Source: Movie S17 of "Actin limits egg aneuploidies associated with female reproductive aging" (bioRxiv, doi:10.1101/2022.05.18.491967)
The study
The authors work with mouse eggs arrested in metaphase II, alter the actin and microtubule cytoskeletons with drugs, reduce the cohesin protein Rec8, which links sister chromatids, and follow the chromatids by live confocal imaging.

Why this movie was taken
It is the combined-drug condition of a four-way comparison (DMSO, Cytochalasin D, SiR-Tubulin, both drugs). The egg is from a young mouse and expresses TRIM21; it was injected with diluted Rec8 antiserum so that Rec8 is partially degraded (TRIM-Away). Before injection it was treated with SiR-Tubulin (1 µM, stabilises and labels microtubules), then with SiR-Tubulin plus Cytochalasin D (5 µg/ml, disrupts F-actin). Green: SiR-Tubulin, labelled "Stable microtubules", showing the spindle. Magenta: H2B-mRFP, chromosomes. Single panel; the grey background is not explained. Z-stacks of about 40 µm in 1.5 µm steps were taken every 5 min; the printed clock runs from 0 to 180 min. Whether frames are projections is not stated for this movie. Scale bar 10 µm.

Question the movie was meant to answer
Where are the chromosomes relative to the spindle over three hours, and do their positions or the spindle change under this treatment?

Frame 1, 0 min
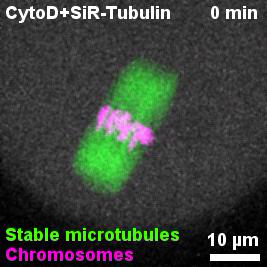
The mouse egg is holding at metaphase II, where cytostatic factor restrains the APC/C until fertilisation. Its spindle lacks centrioles, so the poles are broad rather than pointed, and kinetochore microtubules pull sister chromatids toward opposite poles. Centromeric cohesin containing Rec8 resists that pull, and the resulting tension keeps the chromosomes at the equator. In mammalian oocytes, F-actin also permeates the spindle and has been linked to the bundling of kinetochore fibres.

Here TRIM21 is directed to Rec8 by a limiting antibody dose, so cohesion should be weakened rather than abolished, somewhat as in eggs from older females. The test is whether chromatids stay in place when F-actin is disrupted, which might loosen their restraint, while SiR-Tubulin damps the microtubule dynamics that could move them.

At the start, the spindle is intact and bipolar: SiR-Tubulin labels a dense barrel about 28 µm long and 10 µm across, with blunt ends. The H2B-labelled chromosomes form a single plate across its middle, ragged at the edges, with some arms extending along the spindle axis. No chromosome lies near a pole, so enough cohesion probably remains to hold most sisters together, although individual pairs cannot be resolved. F-actin and Rec8 are not labelled, so their loss is inferred from the treatment.

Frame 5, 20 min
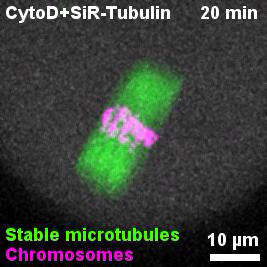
The egg remains arrested at metaphase II, and its sister chromatids stay gathered at the spindle equator. The plate does not split into two sets moving poleward, so there is no sign of anaphase, and no chromatid breaks away toward either pole. The SiR-Tubulin-labelled spindle also keeps its barrel shape, blunt poles and length of about 28 µm, so the opposing forces within it appear balanced.

Within the plate, chromosomes shift slightly: some arms that projected along the spindle axis become less distinct, and by 20 min gaps open between chromosomes on one side. These gaps could reflect local jostling or loosening of the plate, but a slight tilt or focus change could produce the same look, and they are not evidence that sisters have separated. Twenty minutes of stability fits residual cohesion, damped microtubule pulling, or both; this movie alone cannot tell them apart.

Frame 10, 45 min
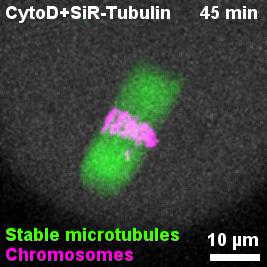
One chromosome element has now left the metaphase plate. It comes from a place where an arm has projected toward the same pole since the start: the projection lengthens at 30 min, draws back at 35 min, then becomes a separate small H2B-labelled body at 40 min. By 45 min it lies about a third of the way to that pole, elongated roughly along the spindle axis. This push-and-retreat start suggests a chromosome under contested pull rather than one released all at once. Weakened cohesion could have freed a single chromatid for kinetochore microtubules to draw poleward. However, small size alone does not identify a chromatid, because mouse chromosomes differ widely in length, and no partner appears in the other half-spindle, so an intact sister pair that lost balanced attachment remains possible.

It moves only about 0.2 µm/min, too slow and too isolated for anaphase, so the egg still appears arrested. SiR-Tubulin evidently has not blocked all chromosome movement; whether actin loss aided the departure cannot be judged here.

The other chromosomes remain equatorial, and the earlier gaps have narrowed, favouring local jostling or tilt over progressive loosening. The spindle keeps its length; one pole looks rounder and the opposite half dimmer, perhaps through tilt.

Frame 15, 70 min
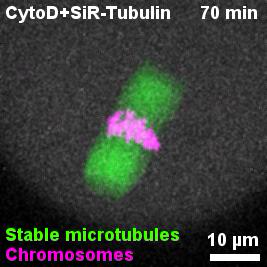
The egg has returned its stray chromosome element to the metaphase plate, so the earlier departure was a reversible excursion. The H2B-labelled body hovers beside the plate without making further headway poleward from 45 to 60 min, sliding about a micrometre sideways across the spindle, touches the plate by 65 min, and is no longer distinct at 70 min.

The return weakens the idea of a freed chromatid pulled steadily to a pole. It better fits a sister pair still linked by residual cohesin and regaining balanced attachment. However, a single chromatid could also be pushed back by chromokinesins on its arms, or be attached to microtubules from both poles, and passage over or under the plate could hide it.

The other chromosomes remain equatorial, though the plate's outline keeps shifting, and the spindle remains a blunt, roughly 28 µm barrel. The egg still appears arrested; SiR-Tubulin permits small chromosome movements, but no lasting scattering has followed.

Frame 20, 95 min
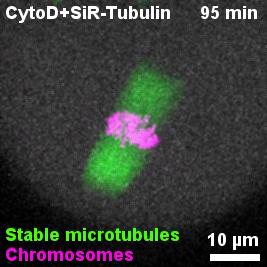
The egg keeps its chromosomes at the spindle equator for another 25 minutes, and none leaves the plate. The element that strayed earlier does not reappear as a separate body, which favours genuine recapture over a brief passage above or below the plate.

The plate is still being worked on locally. From 75 min, short H2B-labelled projections extend toward the brighter half-spindle, and one persists as a narrow finger. This finger lies within about a micrometre of where the stray rejoined, so it may be the same element, back in the plate but still being drawn toward the same pole; continuous identity cannot be followed through the crowded plate. By 90–95 min, others reach into the dimmer half beside a notch in the plate, while its tapered edge has thickened. These could be arms pushed or swung along microtubules, or kinetochore regions under pull; paired sisters cannot be resolved, so they do not demonstrate lost cohesion. Projections on both sides without poleward travel suggest opposing forces remain roughly balanced.

The spindle keeps its length and broad poles but has slimmed from about 10 µm to just under 9 µm across, so microtubules may be slowly lost or packed closer. One half's SiR-Tubulin signal dims further, which tilt or depth could explain without microtubule loss. There is still no anaphase.

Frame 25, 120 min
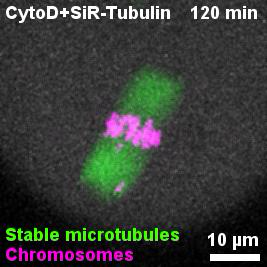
The egg is now losing a chromosome element from its metaphase plate toward one pole, while the rest of the plate stays equatorial. The finger seen at 95 min was apparently a precursor: a small H2B-labelled body separates there by 100 min, reaches mid-half-spindle by 110 min, pauses until 115 min, then lies near the pole at 120 min. Because it leaves close to where the first stray rejoined, and carries a similar H2B signal, it may be the same element making a second, lasting departure. It covers about 7–8 µm in 20 min, with the fastest steps near 0.5–0.7 µm/min. This stop-and-go travel, with the body elongated roughly along the spindle axis, suggests pulling by kinetochore microtubules. My reading of balanced forces at 95 min therefore no longer holds for this element.

A second small body protrudes from the plate into the same half-spindle by 115 min and stands just clear of it at 120 min. Weakened cohesion probably freed single chromatids, although no partners appear opposite, so misattached sister pairs remain possible. The remaining plate becomes more notched, yet the spindle keeps its barrel shape and length, arguing against anaphase or spindle collapse. SiR-Tubulin evidently still permits poleward movement.

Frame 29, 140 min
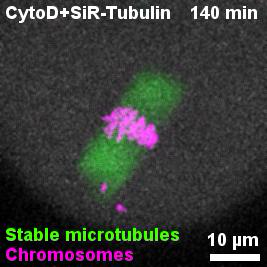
The egg is still losing chromosome elements from its plate to the same pole, now one completely and a second nearly so. The first covers another 3–4 µm by 125 min, passes beyond the SiR-Tubulin-labelled spindle and then stays there, a few micrometres past the pole. It may be held by sparse microtubules too dim to see, or have lost its attachment. The second speeds up to about 0.8 µm/min between 125 and 130 min, then slows near the pole, as expected if shortening kinetochore microtubules draw it in until little fibre remains.

These are probably chromatids freed by weakened cohesion. Neither has a visible partner opposite; they could even be sisters of one pair, or two intact, misattached pairs.

The remaining chromosomes stay equatorial, but their arms form parallel fingers along the spindle axis at 130–135 min, suggesting axial tension; some gaps then close. The spindle remains about 28 µm long, so this is piecemeal loss without anaphase.

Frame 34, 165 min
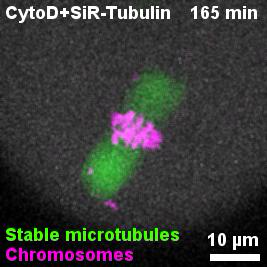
The egg now has chromosome elements in both half-spindles, so the one-sided loss I described at 140 min no longer holds. Small H2B-labelled tufts at one edge of the plate disappear after 155 min. By 160 min, two small bodies lie on that same side of the spindle, one in each half. One moves at about 0.8 µm/min along the spindle's flank toward the previously empty pole, lying just outside the labelled microtubules and still about 3 µm short of the pole's end at 165 min. The other creeps toward the opposite pole. They could be sister chromatids pulled apart once residual Rec8 cohesion failed, but the case is weak. The second body is already about 10 µm from the plate's centre when first seen, so leaving the tufts after 155 min would need about 1.5 µm/min, roughly twice the fastest poleward movement so far. It is also about twice as bright as its supposed sister, although depth could affect that. It may instead be the element lost near that pole, seen again.

Movement elsewhere is less orderly. That element is lost from view after 145 min, and a body at the plate's other edge appears at 150 min, edges closer by 155 min and is then indistinct, perhaps recaptured or hidden.

Most chromosomes remain equatorial in a more compact plate, and the spindle keeps its length. The losses remain piecemeal, without anaphase.

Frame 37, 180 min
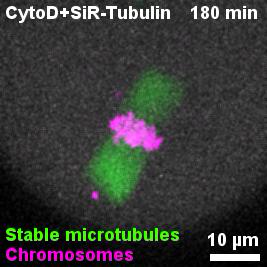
The egg finishes three hours still arrested, with most chromosomes held at the equator and only a few small elements outside the plate. These strays no longer follow poleward paths. The one that approached the far pole by 165 min moves farther outside the SiR-Tubulin-labelled spindle and drifts back toward the level of the equator; at 180 min it is a faint body about 2.5 µm beside the spindle and some 5 µm from its place at 165 min. The pole therefore did not capture it. The one beyond the other pole swings nearly 4 µm around its edge. They have probably lost firm kinetochore attachment or hang on microtubules too sparse to see, though a roll or turn of the spindle could contribute.

The other half of the candidate sister pair is lost from view by 170 min, leaving that pairing unproven. Plate projections lie along the spindle axis at 170 min, then pack closer without new loss. The spindle remains about 28 µm long but is now only about 8 µm across, and one pole tapers. It has therefore slimmed while staying bipolar. Overall, this egg shows limited, piecemeal scattering without anaphase; apportioning it among Rec8 loss, actin disruption and microtubule stabilisation requires the companion conditions.

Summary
The egg is arrested at metaphase II: kinetochore microtubules pull sisters apart while centromeric Rec8 cohesin holds them together. Here Rec8 is partially degraded, F-actin disrupted and microtubules stabilised, although the movie labels only microtubules and chromosomes. The H2B-labelled chromosomes begin as a single ragged plate across a blunt, barrel-shaped spindle (0–20 min). A small element leaves by 40–45 min, hovers, and apparently rejoins the plate by 70 min. Lasting loss starts at 100 min, when an element separates close to where the first rejoined, possibly the same one, and moves intermittently to near one pole by 120 min, then passes beyond it by 125 min. A second follows, nearly reaching that pole by 140 min, and is lost from view after 145 min. At 160–165 min small bodies appear in both half-spindles; one approaches the other pole along the spindle's flank, but a sister relationship is unproven. By 180 min two strays remain visible, both outside the labelled spindle. Most chromosomes stay equatorial throughout. Cohesion probably fails in a few pairs without anaphase, since the plate never splits into two sets.

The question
Most chromosomes stay at the spindle equator for three hours, but a few small elements leave. The plate is intact at 0 min, one element is temporarily displaced at 45 min, two lie near or beyond one pole at 140 min, and two lie outside the spindle at 180 min. The spindle remains bipolar and about 28 µm long but slims from about 10 to 8 µm across; one pole tapers late, and SiR-Tubulin signal falls, more in one half. The companion movies suggest restraint. The egg given Cytochalasin D alone has up to nine separate bodies and over a third of its visible chromosome area outside the main mass at 150–180 min; DMSO shows up to three bodies, SiR-Tubulin alone no more than one, briefly, and this egg up to three with under a tenth of the area in most late frames. This fits microtubule stabilisation limiting the scattering seen after actin disruption, but it is one egg per condition, and strays that vanish cannot be identified as single chromatids.

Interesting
1. The first stray returns (45–70 min), and a lasting departure later begins within about a micrometre of that place (100 min). One element may have been recaptured and then lost, as residual cohesin or balanced attachment failed. The return is moderately sure, the shared identity unsure. In the SiR-Tubulin-only egg an element also leaves and rejoins, so actin disruption is not needed for such excursions. Kinetochore labelling with faster, full-volume imaging would distinguish pairs from single chromatids.

2. Early strays go to the same pole without visible partners (100–140 min). This could mean misattached pairs, or sisters retained in the plate by chromokinesins or attachment to both poles. The bias is clear in this egg but rests on two elements. Tracking kinetochores in many eggs, with cold-stable fibres fixed and stained afterwards, would test it.

3. Strays pass beyond or beside the spindle instead of stopping at the poles (125–180 min), while the spindle itself slims. Acentriolar poles may anchor chromatids poorly, F-actin may normally confine them, or the spindle may lose outer microtubules; the SiR-Tubulin-only spindle does not slim. The positions are fairly secure, though spindle roll could contribute; the cause is speculative. Compare strays and spindle width with and without Cytochalasin D in many eggs, and stain pole proteins and residual microtubules.

